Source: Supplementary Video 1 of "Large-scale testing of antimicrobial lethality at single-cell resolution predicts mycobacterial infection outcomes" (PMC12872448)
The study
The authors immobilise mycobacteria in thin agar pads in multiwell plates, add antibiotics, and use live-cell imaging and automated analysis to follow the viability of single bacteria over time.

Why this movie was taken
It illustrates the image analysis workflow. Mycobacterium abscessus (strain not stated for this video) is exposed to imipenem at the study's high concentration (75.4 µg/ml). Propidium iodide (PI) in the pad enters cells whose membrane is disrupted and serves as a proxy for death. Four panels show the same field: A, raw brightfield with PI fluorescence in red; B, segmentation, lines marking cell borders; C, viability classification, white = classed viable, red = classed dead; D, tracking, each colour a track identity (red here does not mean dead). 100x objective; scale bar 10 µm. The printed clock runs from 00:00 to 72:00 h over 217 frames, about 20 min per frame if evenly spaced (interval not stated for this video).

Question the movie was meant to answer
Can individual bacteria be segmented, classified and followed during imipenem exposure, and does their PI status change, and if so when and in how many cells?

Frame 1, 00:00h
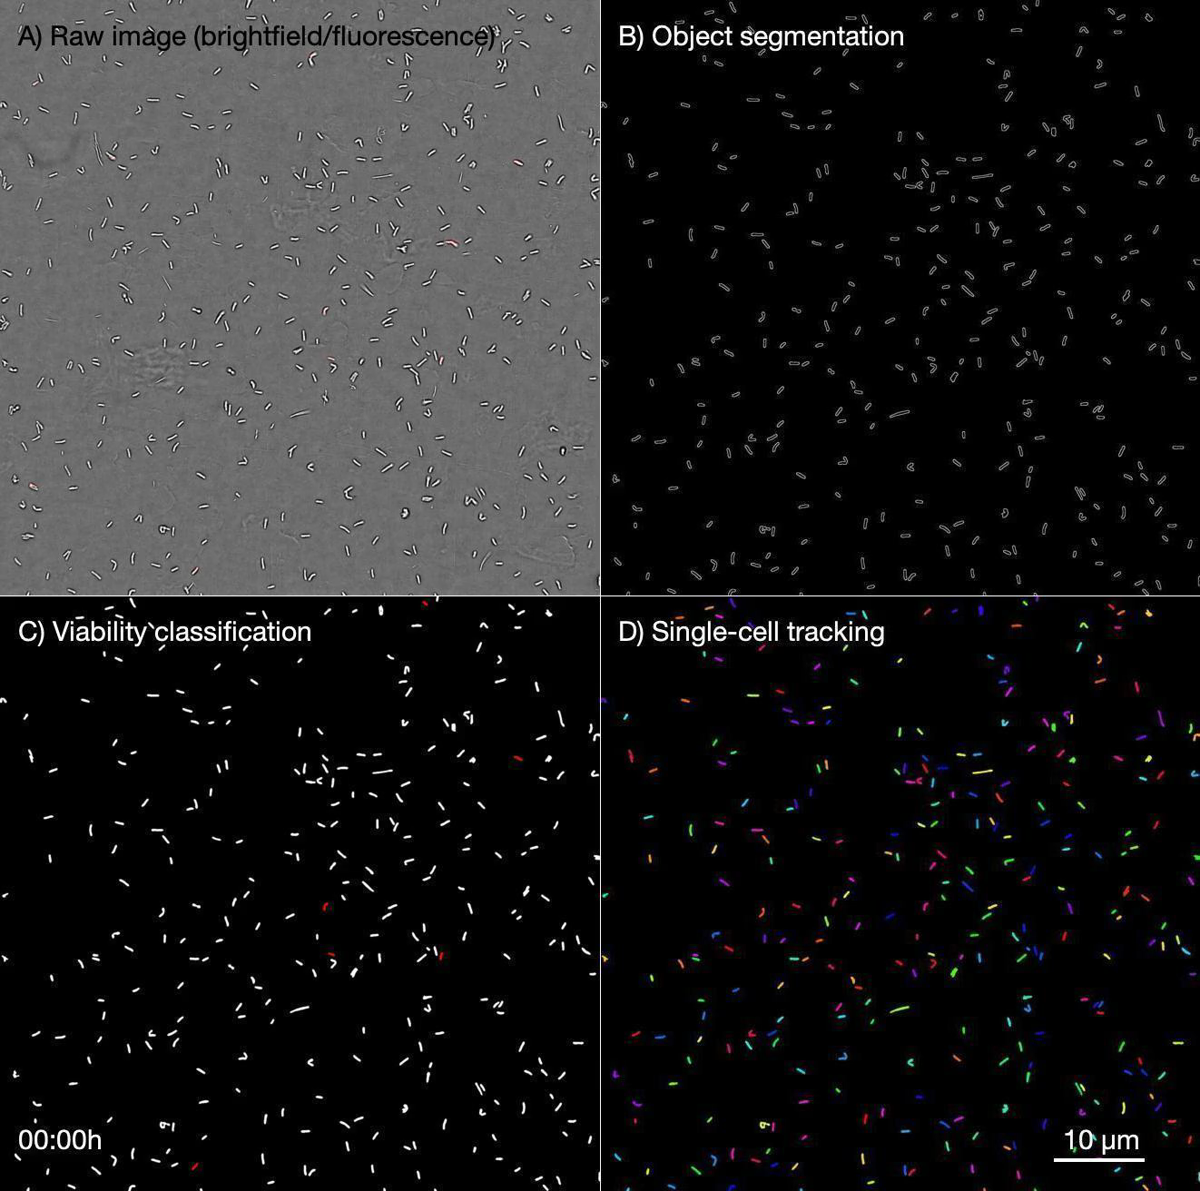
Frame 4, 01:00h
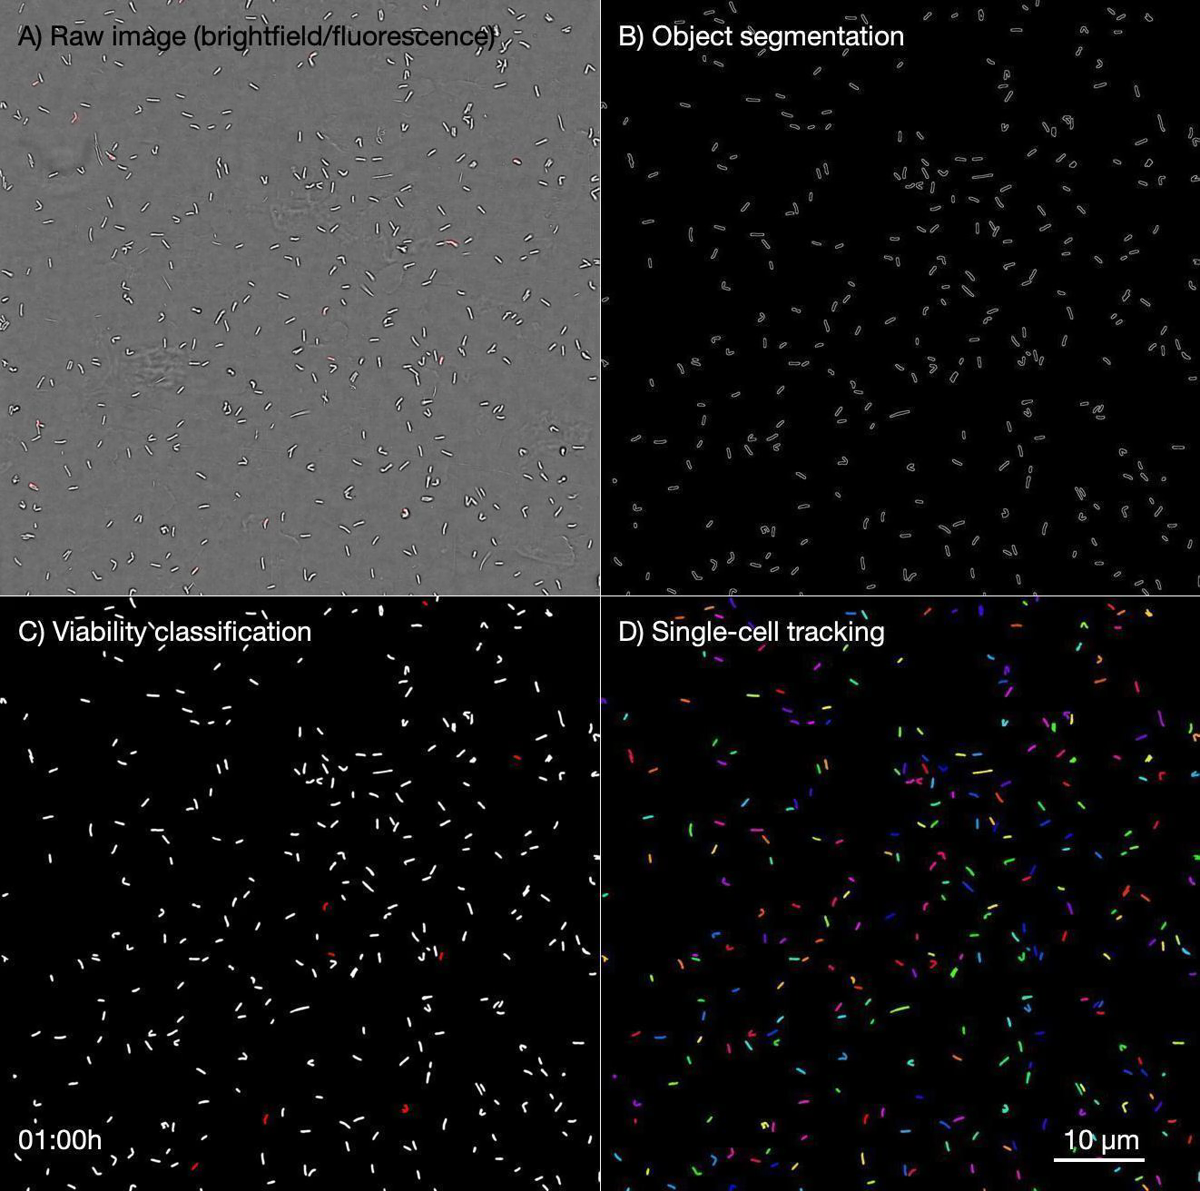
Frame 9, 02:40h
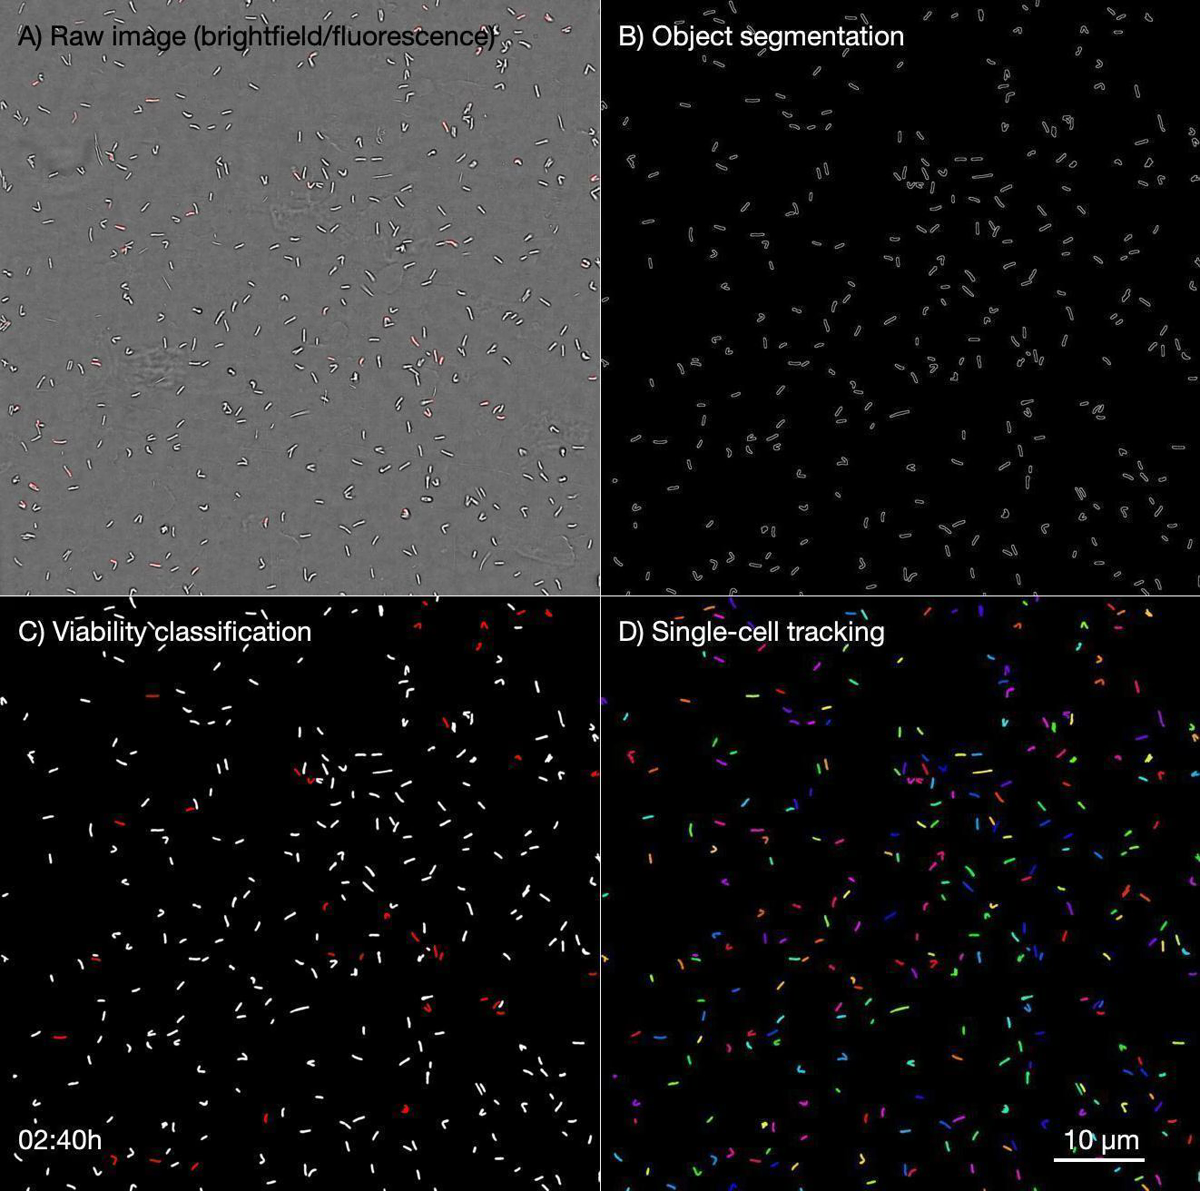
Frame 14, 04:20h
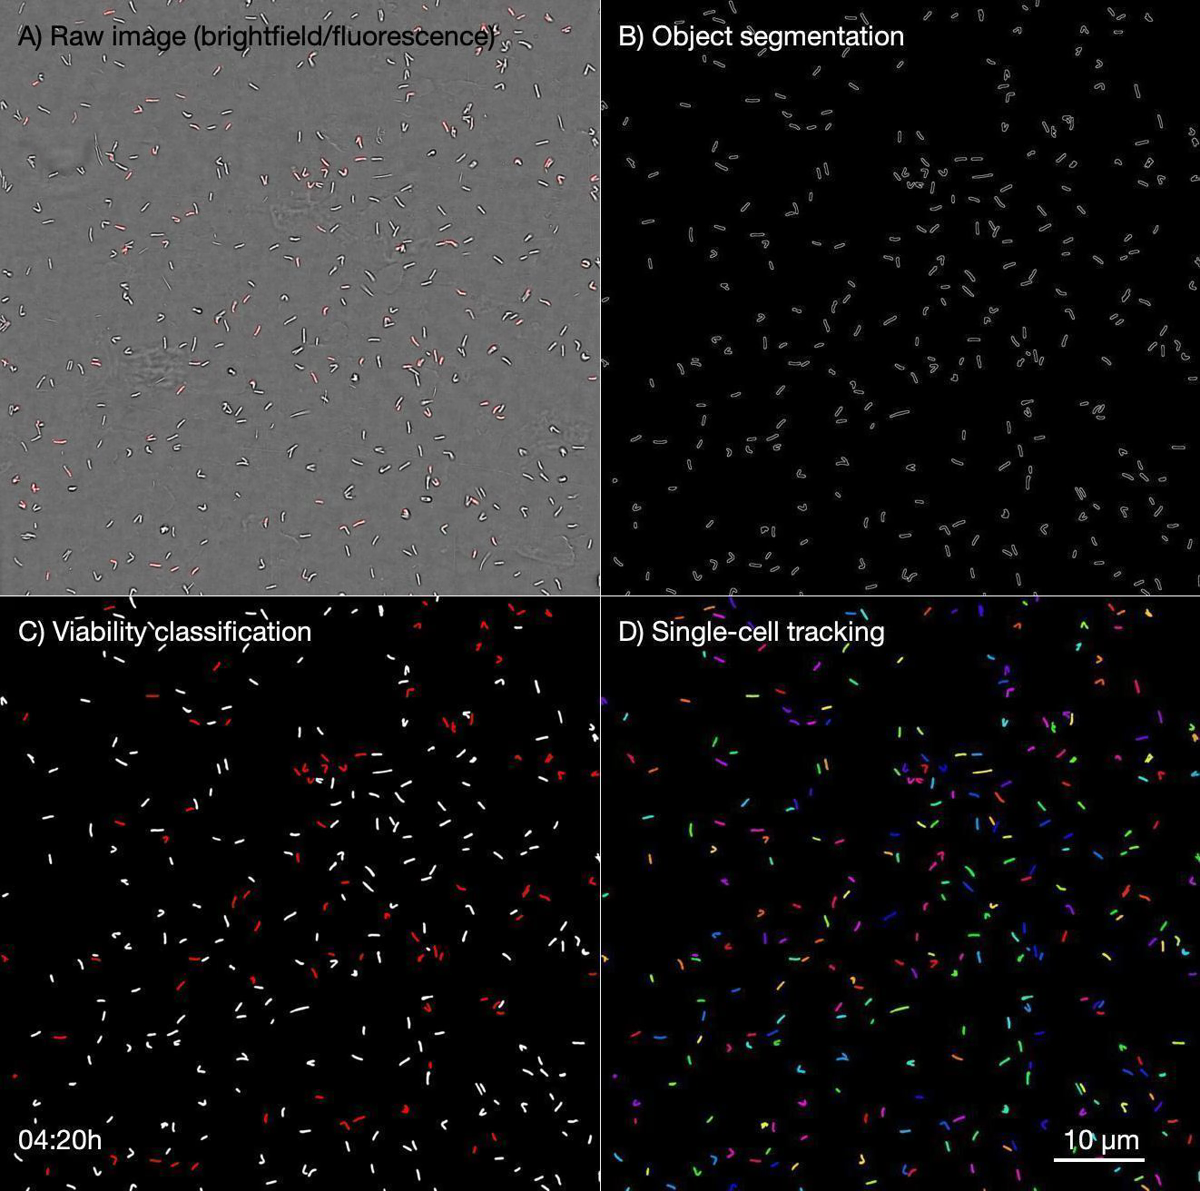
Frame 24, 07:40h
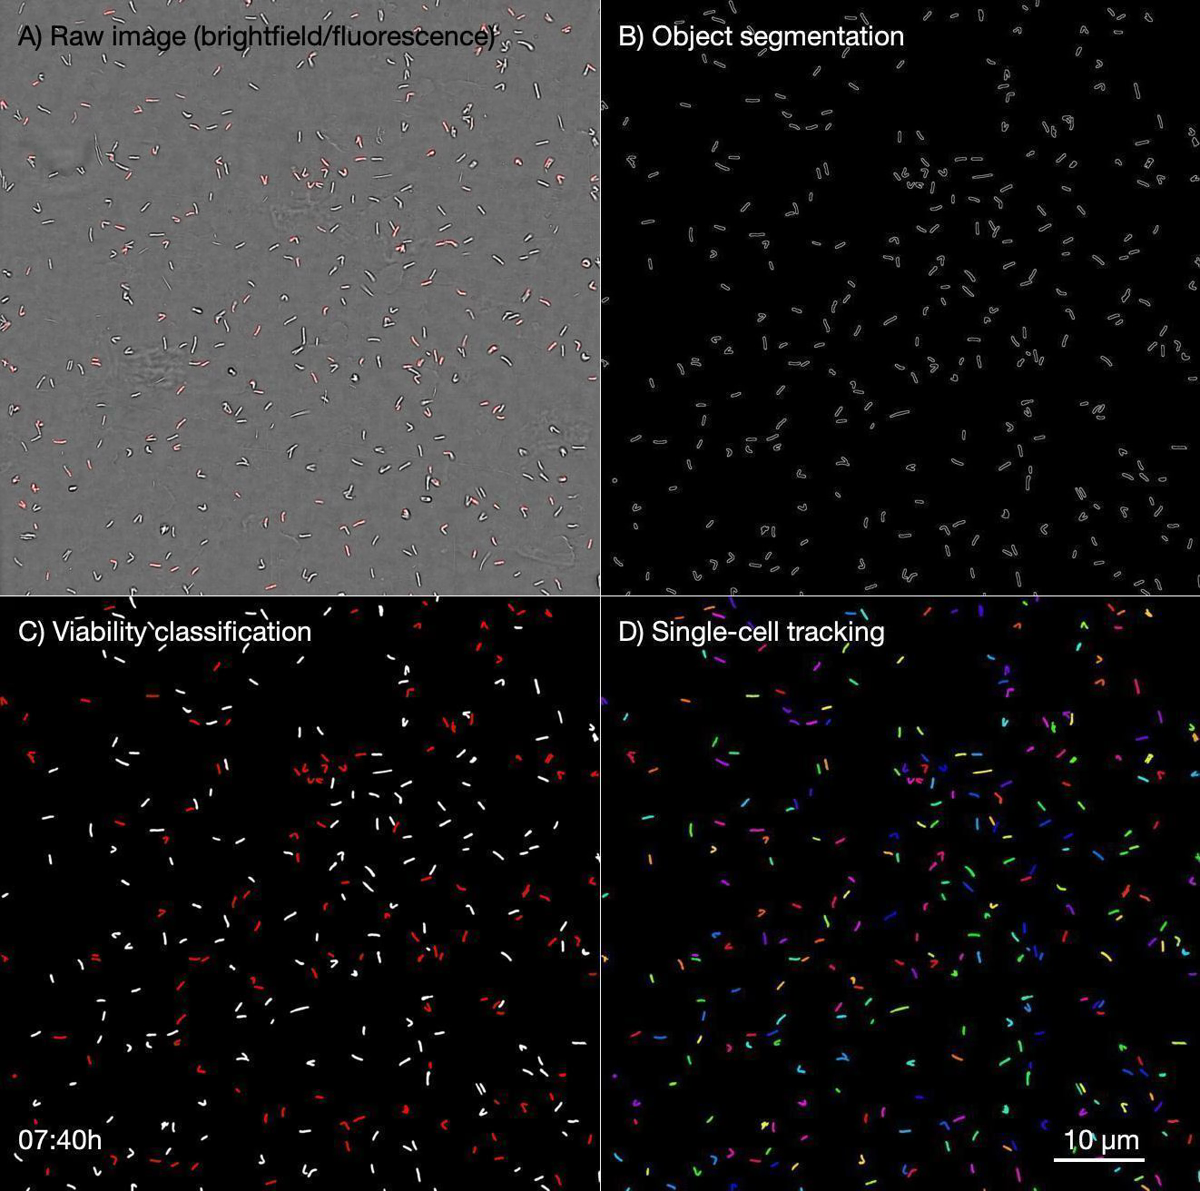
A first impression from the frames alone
Rods that barely elongate in the first four hours are the ones still excluding PI three days later. Seen: straight rods still PI-negative at 72:00 had lengthened by about 2% by 04:00, against about 18% in rods that were intact then but died later. The cell's state in the first hours therefore appears to predict its PI status days later, well beyond the growth window. Known: beta-lactams harm cells most when they are building wall. Inference: low wall synthesis at or soon after drug contact, perhaps a slow-growing or dormant state that predates the drug, may spare cells. Alternatives: these rods were already non-viable without leaking, they took up less PI, or few survivors and selective outlining bias the comparison.

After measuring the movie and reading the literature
Most non-growing "survivors" are not ordinary rods
In one imipenem movie, 7 of the 11 apparent survivors that did not grow are faint, tapered or fading outlines, not ordinary bacteria, and 10 of the 14 remaining dye-free rods did grow early, leaving only four non-growing rods as possible evidence.

Tests this claim most needs cannot be run here: pre-drug growth, washout and regrowth of the same rods, untreated and replicate fields. What follows concerns association in one field.

The first reader proposed that rods which barely elongate early in imipenem are the ones still excluding propidium iodide (PI) at 72 h, because cells building little wall are spared. The numbers reproduce: straight survivors lengthened 3.4% by 4 h against 19.7% in those that died later (21 against 110 objects).

The survivors are not one population. Eleven of the 21 lengthened <5%. In the raw image, six of these are faint streaks, a filament or tapered defocused outlines, present as such from the first frame; a seventh is a long outline that fades. I did not score appearance blind, and cannot say whether they are debris, ghosts or tilted cells. Leaving them out raises the survivor median to 14.3%. Ten of the 14 rod-like survivors did elongate, some by 25-40%, so early non-growth is not what marks survivors in general. Nor does less elongation mean later death among the 110 rods that died (rho -0.055, p=0.57).

A residual stands against a pure artefact. Four rod-like survivors, two clear and two small and dim, did not elongate: 4 of 14, against 3 of 110 dying rods (p=0.003). The elongation difference is p=0.022 after removing the seven, and p=0.15 at the strictest contrast cut, but that cut may discard real cells: the few equally faint dying rods elongated normally. Matching survivors on contrast and length gives no significant difference after removal (p=0.39) but a significant one before (p=0.008).

The mechanism is untested. The four rods could be tolerant, or already dead without taking up PI. In Corynebacterium, lysed ghosts are PI-negative and growth arrest is not specific for death. In E. coli, most ampicillin persisters from exponential culture had been growing, but non-growing cells dominated after stationary phase, so either outcome has precedent.

The source paper, in the parts I read, relates growth to tolerance between strains, not between cells, and at the high imipenem dose the growth-rate link is not significant (P=0.07). Its GFP test indicates that most PI-negative cells after cefoxitin or moxifloxacin are active, so I do not extend the artefact beyond this movie. The washout movie cannot test the claim.

Conclusion: most of the striking gap comes from seven objects that are not ordinary rods; a four-cell association remains open.

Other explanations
1. Low wall synthesis protects (about 15%). For: 4 rod-like non-elongating survivors of 14 against 3 of 110 dying; known beta-lactam biology. Against: 10 of 14 rod-like survivors elongated; no graded relation in 110 dying rods; contrast- and length-matched difference not significant.
2. The non-elongating rods were already non-viable but sealed or DNA-poor, so never stain (about 10% as explanation of the residual four; also possible for the faint objects). For: growth absent and dim in 85 and 178. Against: 77 and 244 keep normal contrast for 72 h. Needs washout and regrowth or a metabolic reporter; cannot be run here.
3. Tilted real cells with growth and PI under-recorded. For: 114 and 173 taper out of focus. Needs a z-stack. Compatible with the main explanation.
4. Chance or post-hoc selection for the residual (about 5%). For: four cells, one field, unblinded choice. Against: Fisher p=0.003.
5. Lateral drift or length noise: disfavoured.

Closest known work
PMC5007472 (opened) is nearest: time-lapse PI in antibiotic-treated Corynebacterium glutamicum; lysed ghosts are PI-negative and growth arrest is not specific for death. Same caution; different species, and it does not test early elongation as a predictor.
PMC12074638 (opened): E. coli under ampicillin; most persisters from exponential culture were growing before drug, non-growing ones dominate after stationary phase. It has pre-drug history and regrowth, absent here.
PMC12872448 (source, opened): strain-level link only.
PMC10333910 (abstract only): beta-lactam lysis rises with filamentation.
Left as new: only the uncertain four-rod association in M. abscessus.

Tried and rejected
My first draft said filtering removed the effect and that only two ordinary rods remained. A closer montage and appearance-based exclusion showed four rod-like cells and a residual effect, so both statements are withdrawn.
Graded effect: none among dying rods. Partial correlation with survivors, adjusting initial length and density: -0.22, p=0.012 (all); -0.13, p=0.15 (contrast >=44). Matching on contrast and length before removal gives -14.2 points, p=0.008 (n=21), against the artefact reading; after removal -1.6, p=0.39 (n=14). Matching is poor at lowest contrast, where only four dying straight rods exist.
Excluding id 126, which may merge with a neighbour, as well as 32 and the faded 10 and 123 gives n=12, +14.3%, p=0.013, 4/12 against 3/110, p=0.002.
Later growth at contrast >=44: final length ratio 1.23 in survivors, 1.24 in the dead.

